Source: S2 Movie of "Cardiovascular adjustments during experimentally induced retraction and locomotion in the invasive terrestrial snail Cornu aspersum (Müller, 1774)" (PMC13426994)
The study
The authors film the beating heart of intact adult land snails through the shell, lit by a red and a green laser, and compare heart rate and beat-to-beat variability in two induced states. Body size and crawling speed are also measured.

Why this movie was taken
It shows one individual in both states, side by side. Left, "Retracted": the shell was wrapped in parafilm with a breathing opening, and recording began 5 min later. Right, "Free-moving": the snail was held upward by a clamp while its foot turned a small treadmill. No dye or genetic marker is used; grey level is laser light through shell and tissue. In the authors' processing, videos were rotated so the auricle (atrium) lies above and the ventricle below, and cropped around the heart; ventricular brightness was read as lower in contraction and higher in expansion. Analysis used 0.0333 s per frame; the movie has no clock or scale bar, and its playback speed is not stated.

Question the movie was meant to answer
How does the heart fill and contract, and with what rhythm, in each state in the same snail?

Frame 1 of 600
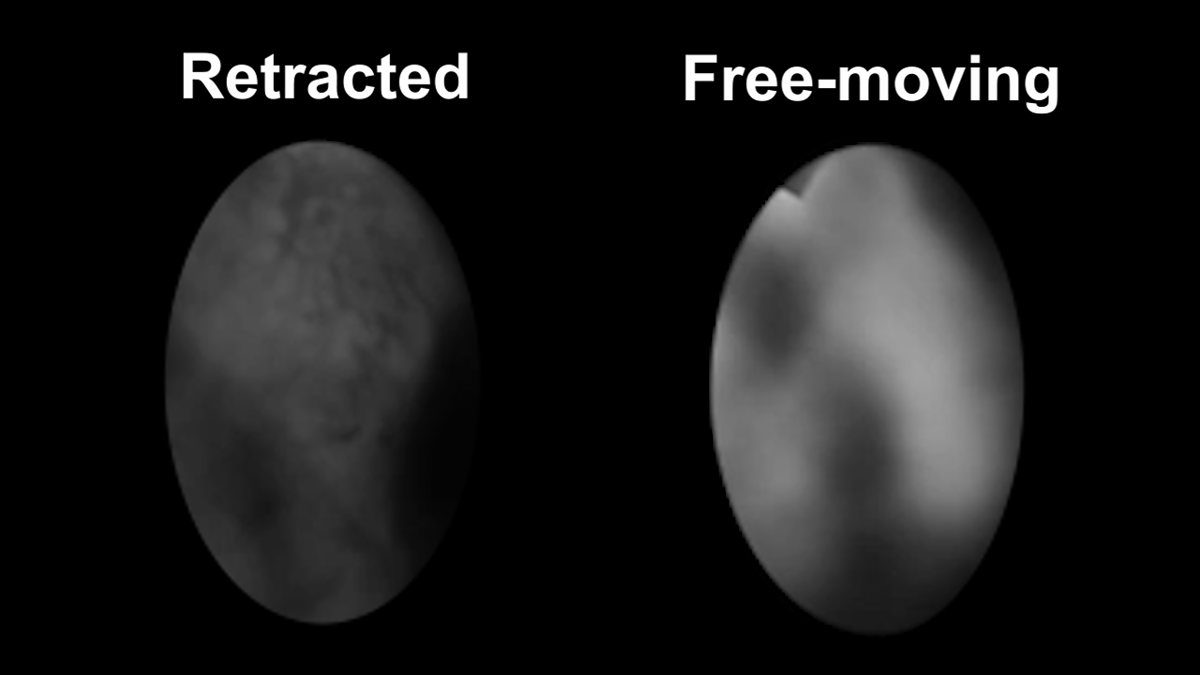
The snail's heart is a two-chambered pump in a pericardial sac beside the lung. The thin-walled auricle receives oxygenated hemolymph from the pulmonary vein and passes it through a valve to the muscular ventricle, which ejects it into the aorta and on to open tissue spaces. In other gastropods the beat is myogenic, with nerves adjusting it: serotonin typically speeds and strengthens it, while acetylcholine often slows it. Because the pericardium encloses a nearly fixed volume, ventricular emptying is thought to help draw hemolymph into the auricle.

The movie compares this pump in one animal under two demands. Retraction squeezes the body into the shell, probably altering venous return and gas exchange; crawling requires working foot muscle, mucus secretion and a pressurised hemolymph skeleton.

At this instant neither heart's phase can be assigned, since filling and contraction are defined by change. The retracted snail shows fine, mottled texture in the auricular half, possibly folded wall or overlying lung tissue, above a darker ventricular region. The crawling snail shows broad pale and dark areas without clear chamber borders. Its brighter view need not mean a fuller heart, because posture, shell and illumination also set transmitted light. Rhythm must come from later frames.

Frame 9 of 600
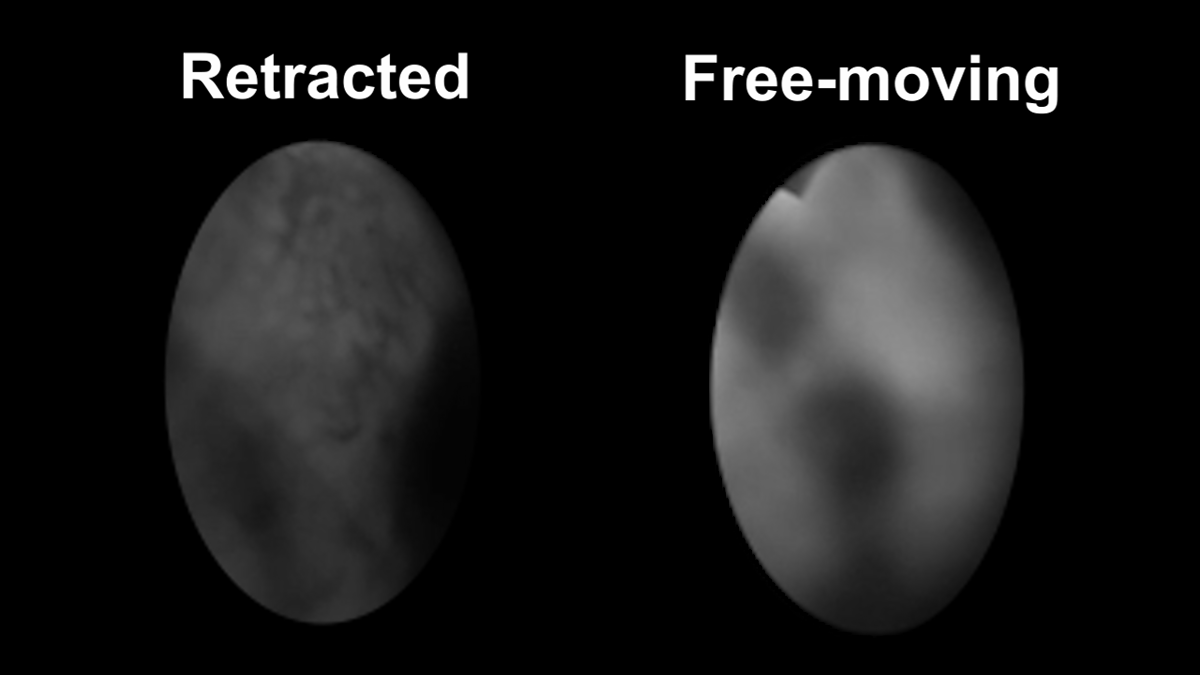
The crawling snail's heart makes a rapid mechanical change, then largely holds its new form. Within about three frames, a pale lobe reaching down from the auricular half withdraws toward the auricle, and the central dark area becomes shorter and more compact. The lowest tissue brightens as the lobe's former area dims. By the authors' brightness convention, brightening in the ventricular region means expansion, so this exchange fits a brisk auricular contraction that pushes hemolymph through the valve and fills the ventricle. The near-plateau afterwards would then be the filled ventricle before, or early in, its own contraction.

This assignment is provisional. If the lobe is instead ventricular lumen, its loss would be ventricular contraction, and the chambers may also be shifting. The valve and aortic outflow are not visible.

The retracted heart changes far less: its mottled texture shifts subtly and its ventricular region lightens only slightly. It could be between beats or in a slow phase; so short an interval does not establish a lower heart rate.

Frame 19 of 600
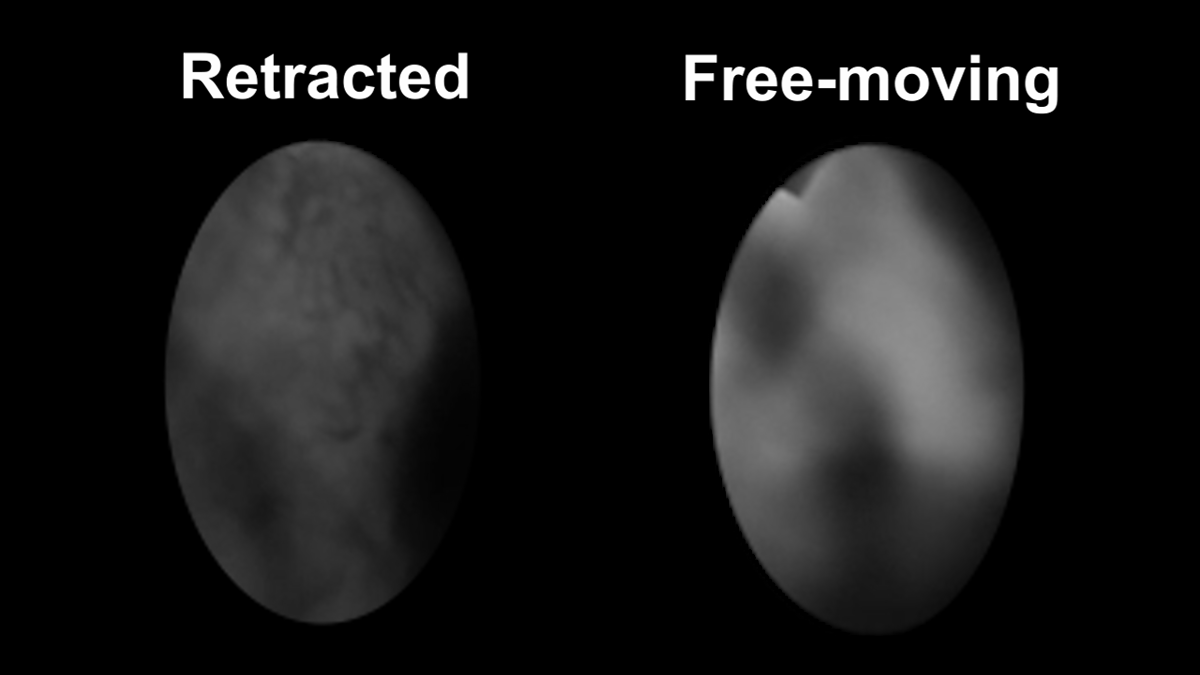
The crawling snail's auricle is probably refilling while its ventricle empties. The pale lobe lengthens steadily toward the ventricular end, more slowly than it withdrew earlier. Over the same interval, the tissue beyond its tip darkens and the dark central area retreats the same way. By the authors' convention, that dimming fits ventricular contraction. In a nearly fixed-volume pericardium, a shrinking ventricle would help pull the auricle open and draw hemolymph from the pulmonary vein, which would explain why the two changes run together. In a mussel heart followed by MRI, venous inflow and auricular filling likewise rise during ventricular contraction [PMC5155536].

This slow phase fits an auricle that discharged quickly and is now being recharged. The alternative remains that the lobe is ventricular lumen refilling, because the valve between the chambers is not resolved.

The retracted heart's folds shift only slightly, with no clear exchange between chambers. It has not shown a full beat, so its rhythm is still unknown.

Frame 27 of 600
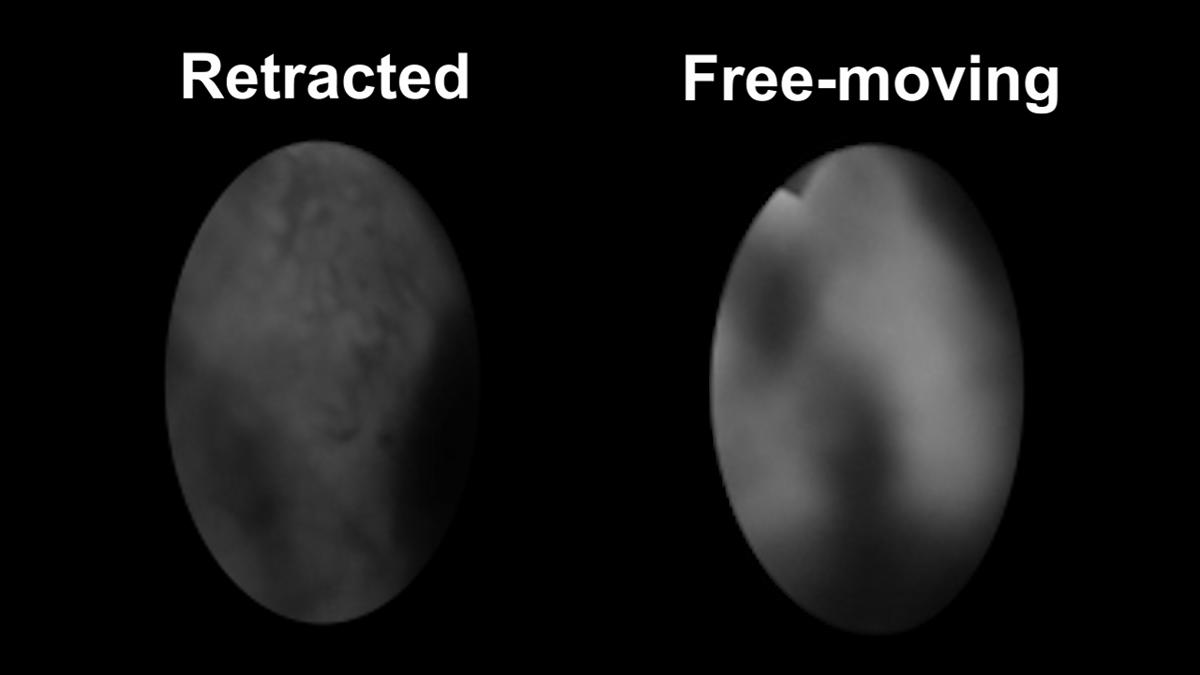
The crawling snail's heart continues the same slow phase and appears to be nearing its end: the auricle is probably almost full and the ventricle almost empty. The pale lobe extends further toward the ventricular end, with most of the advance in the first half of the interval and little after that. The pale tissue on the opposite flank also advances, while the lowest tissue darkens and the dark centre becomes a longer, narrower band between them. Because both flanks advance together, the shortening ventricle may be drawing the junction between the chambers toward its apex, stretching the auricle as it fills. The slowing would then fit a ventricle approaching its minimum volume or an auricular wall becoming taut. A lobe formed by ventricular refilling still cannot be excluded.

The heart has now regained an extended lobe after its early rapid withdrawal, but a second withdrawal is needed to time a beat. The retracted heart's folds shift only faintly, so it still shows no identifiable beat.

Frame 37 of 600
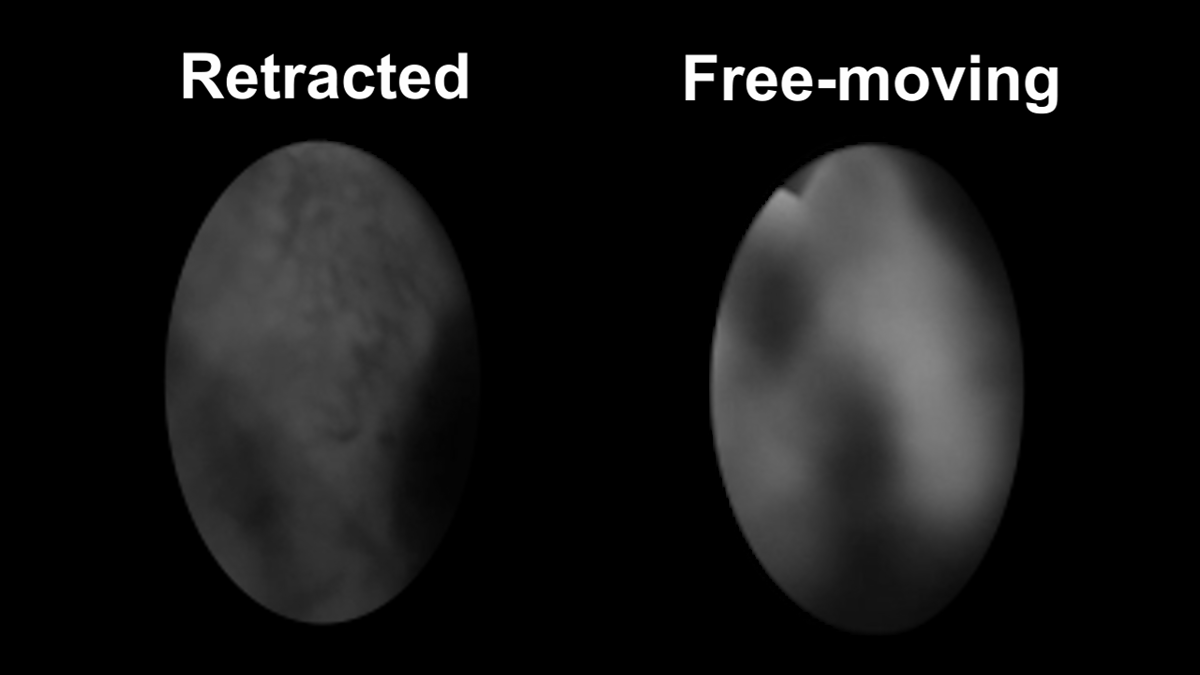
The crawling snail's heart ends its slow phase and probably begins the next auricular contraction. For most of the interval the pale lobe and opposite flank only creep toward the ventricular end, as expected of a nearly full auricle beside a nearly empty ventricle. Then, in the last frame or two, the opposite flank dims and draws back, the lobe narrows, and the dark centre broadens. This abrupt reversal after a near-hold fits a new wave of muscle shortening, rather than continued passive filling. The lobe's tip remains extended, so the flank appears to lead, though tissue rotation could also produce this asymmetry. Ventricular contraction remains possible if the pale tissue is ventricular lumen.

If this is the same event as the early withdrawal, one cycle spans roughly 35 frames, a little over a second if movie frames match recording frames; full withdrawal must confirm it.

The retracted heart's folds barely shift, so no beat is identifiable there yet. Its ventricular region lightens slowly, which fits a long pause with gradual filling, although the whole view brightens too.

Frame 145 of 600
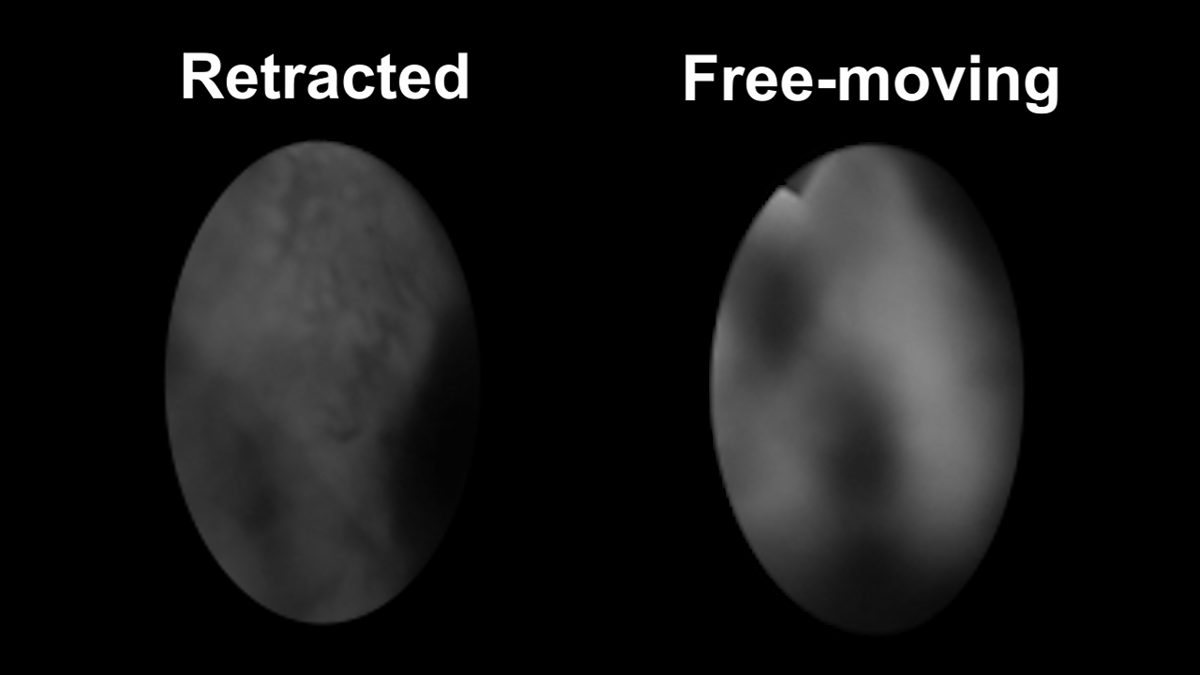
The crawling snail's heart repeats a steady beat: the auricle probably discharges quickly, then refills slowly as the ventricle empties. From frame 109, the pale lobe collapses toward the auricle within about four frames while the lower tissue brightens, as expected of a filling ventricle. The lower tissue then dims as both pale flanks advance behind a distinct front, perhaps the auriculoventricular junction drawn down by the shortening ventricle. Near-matching states at frames 109 and 145, with withdrawals at 38, 74 and 111, put the cycle near 36 frames: about 1.2 s, or 50 beats per minute, if movie and recording frames match.

The retracted heart shows its first clear beat, and it is slower. Between frames 101 and 108 its auricular flank darkens and refolds while the ventricular region lightens until about 113, as expected of an auricle discharging into a relaxed ventricle. That region then dims and the flank pales again from about 123 to 145 behind a sharpening curved margin, fitting ventricular ejection with auricular refilling.

A smaller ventricular dimming came earlier, from about 63 to 89, with no auricular discharge before it in this interval. It could be a weak extra contraction, or a ventricle yielding to a swelling auricle.

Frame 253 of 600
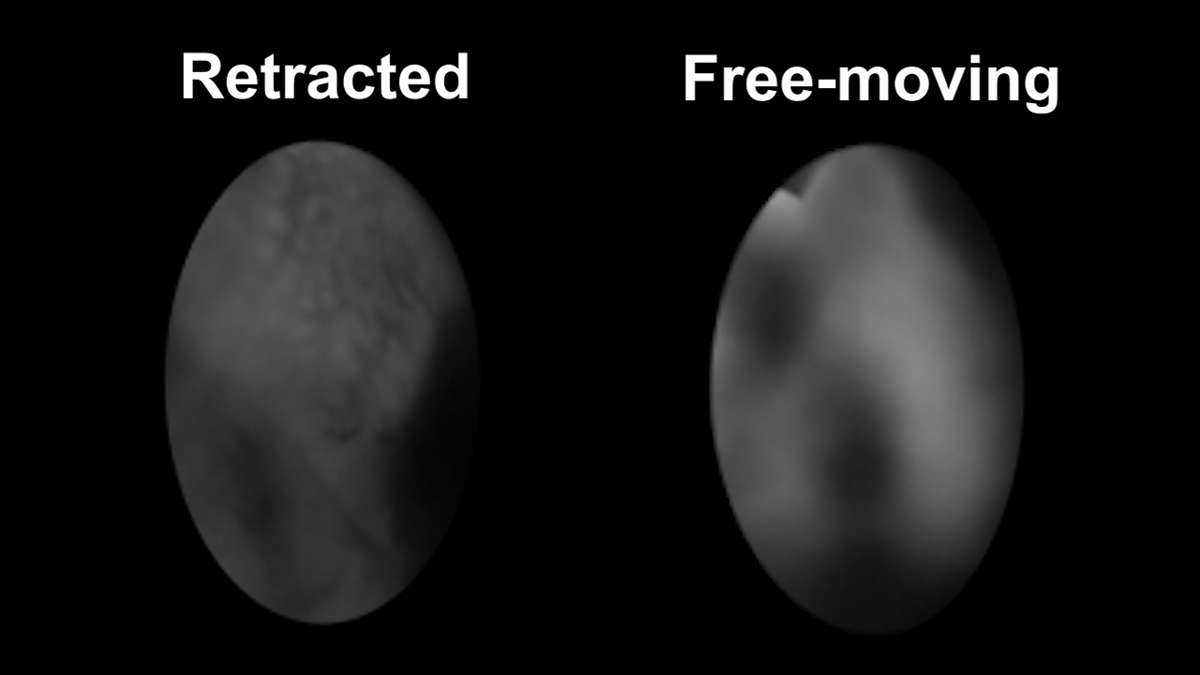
The crawling snail's heart is holding a regular rhythm and stroke. The auricle is near-full again, with the lobe and dark centre almost as they were at frames 145 and 217, which supports the 36-frame cycle. The auricle empties within about four frames, and the lower tissue stays pale for about five more, probably the filled ventricle before ejection. Both flanks then advance behind a sharp front for about half the cycle, as expected of ventricular shortening drawing down the junction. In the last frames the front softens and the lowest tissue lightens slightly; the ventricle is probably relaxing and starting to refill before the next auricular contraction.

The retracted heart finishes ejecting and then pauses. Its ventricular region is darkest near frame 151 and its auricle is refilled by about 165. Until about 225 little moves: the ventricular region lightens slowly and the junction creeps back toward the auricle, probably slow filling through a relaxed valve. Then the ventricle dims over some 30 frames as the auricular flank pales further and its margin sharpens, repeating the smaller shortening seen before the first discharge. No auricular discharge has occurred since frame 101, so that cycle already exceeds 150 frames, under about 12 per minute at matching frame rates.

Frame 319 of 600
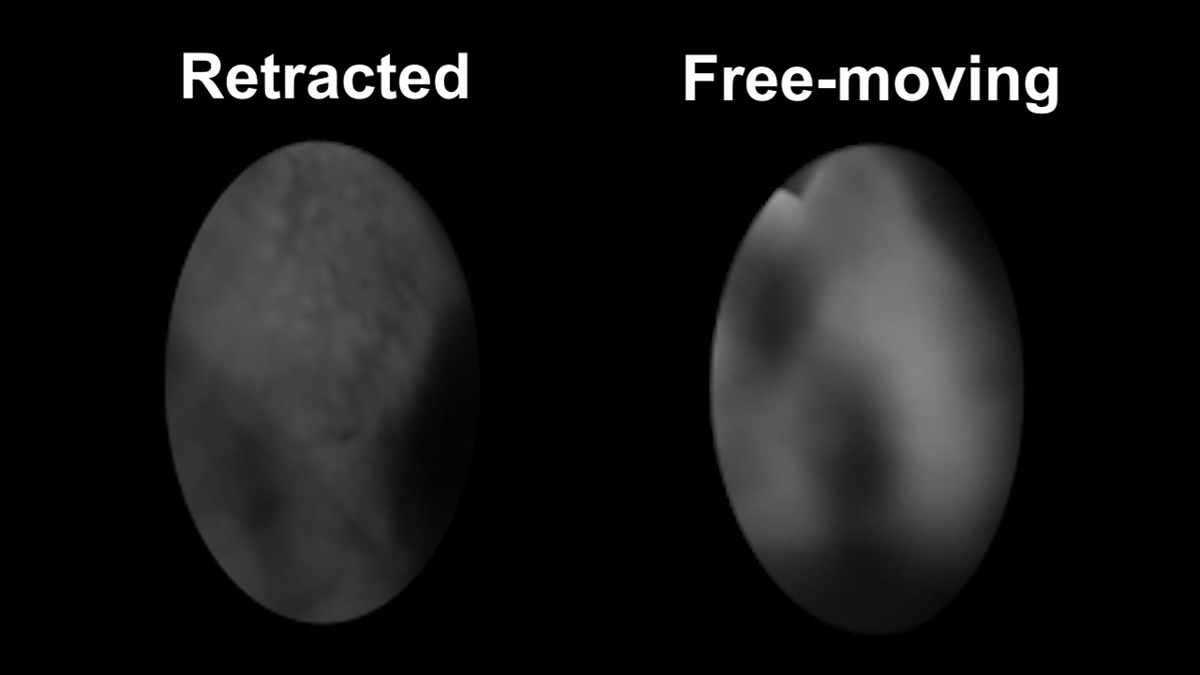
The crawling snail's heart is still keeping a steady rhythm, with no visible loss of stroke. The auricle's pale lobe withdraws between frames 287 and 297 as the ventricular region lightens, then re-extends behind a sharp front as that region darkens, fitting auricular discharge followed by ventricular ejection. The front moves farthest between frames 301 and 310, then slows. By frame 319 its softened edge suggests ventricular relaxation has begun. The near match with frame 283, and withdrawals still falling on multiples of about 36 frames, point to stable pacemaking.

The retracted heart beats again, which gives its first full cycle. Its auricular flank darkens sharply between frames 260 and 268 as the ventricular region lightens until about 272. The ventricle then dims until about 311 while the auricle refills behind the descending curved margin, fitting ventricular ejection and auricular suction or passive filling. This discharge begins 159 frames after the one at 101, with none between: about 5.3 s, or 11 auricular beats per minute, at matching frame rates, less than a quarter of the crawling rate. Most of the difference is the pause, because discharge and ejection are only about twice as slow as in crawling.

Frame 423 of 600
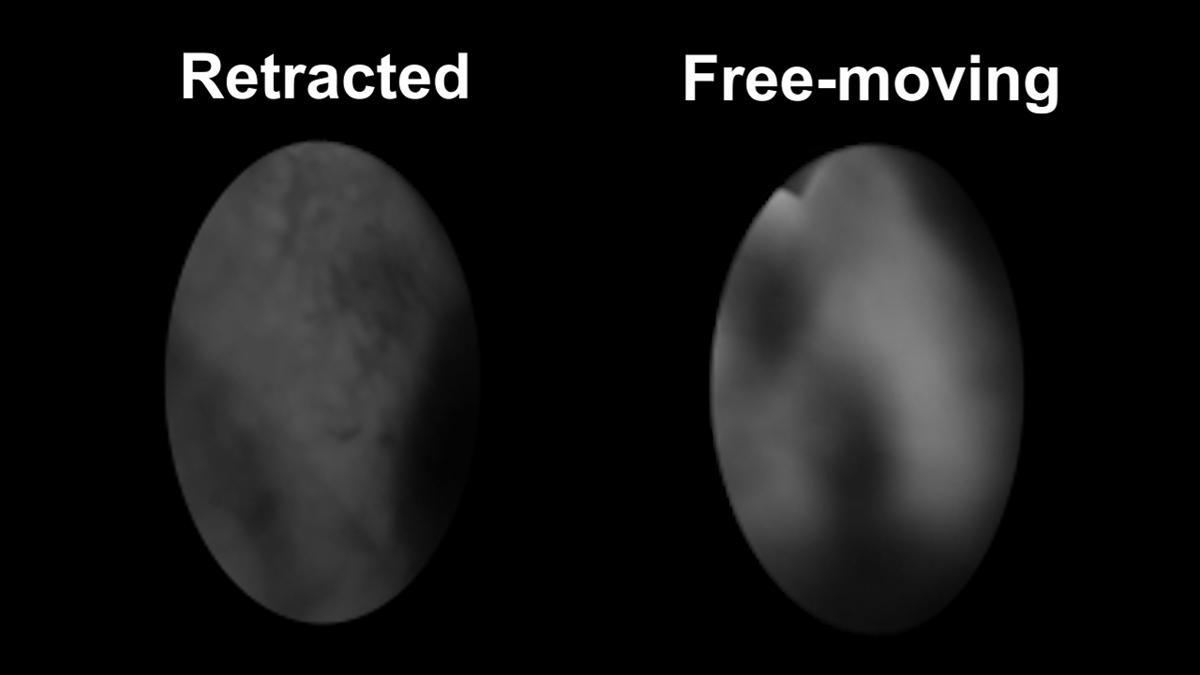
The retracted snail's heart completes another slow cycle. From about frame 325 to 375 it pauses, with the auricle nearly full and the ventricular region lightening slowly. The ventricle then dims between about 377 and 409 as the flank pales further, the same smaller shortening that preceded the earlier discharges. The flank stays pale until about frame 410, then by 419 darkens sharply into a folded patch, as expected if the auricular wall crumples while emptying. The ventricular region lightens strongly over the same frames and until about 424, which fits filling. Quick discharge after a long hold resembles the crawling heart's pattern.

This discharge begins 151 frames after the one at 260, slightly sooner than the 159 before it, so the rate stays near 11–12 per minute at matching frame rates. The ventricle shortens twice per cycle, once weakly and once after auricular discharge, so counting ventricular dimming alone would give about double.

The crawling heart's state is unchanged. Its auricle again empties between frames 396 and 401, eight 36-frame cycles after the frame-109 discharge, then refills behind a similar front. Pacemaking and stroke therefore remain stable, and clearly faster than in retraction.

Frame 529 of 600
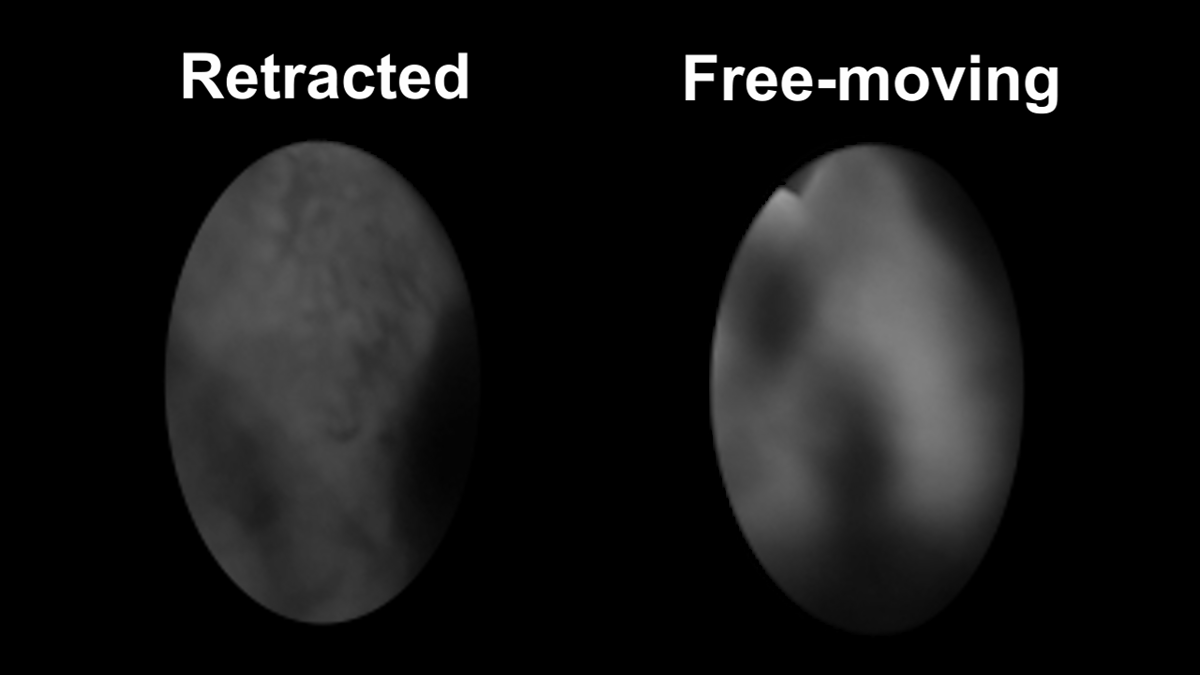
The retracted snail's heart ejects, refills its auricle and enters another long pause. The folded flank is darkest near frame 433, then brightens until about 474, while the ventricular region dims from 424 to about 461 and the curved junction descends. This again fits an emptying ventricle and a stretching auricular wall. From about 475 to 529 the relation turns around gently: the ventricular region lightens slowly, the junction drifts back toward the auricle, and the flank is flat or slightly dimmer. The valve is probably open and the relaxed ventricle filling slowly, without visible auricular contraction.

No auricular discharge occurs in this interval, as expected of a cycle of about 150–160 frames, roughly 11–12 per minute at matching frame rates. The pause, rather than a lost or hidden beat, accounts for most of the slowing.

The crawling heart has not changed state. Its auricle discharges between frames 502 and 507, three 36-frame cycles after the frame-397 beat, and refills behind a similar front. The slower retracted beat could reflect lower demand, altered venous return or neural control, none of which is measured here.

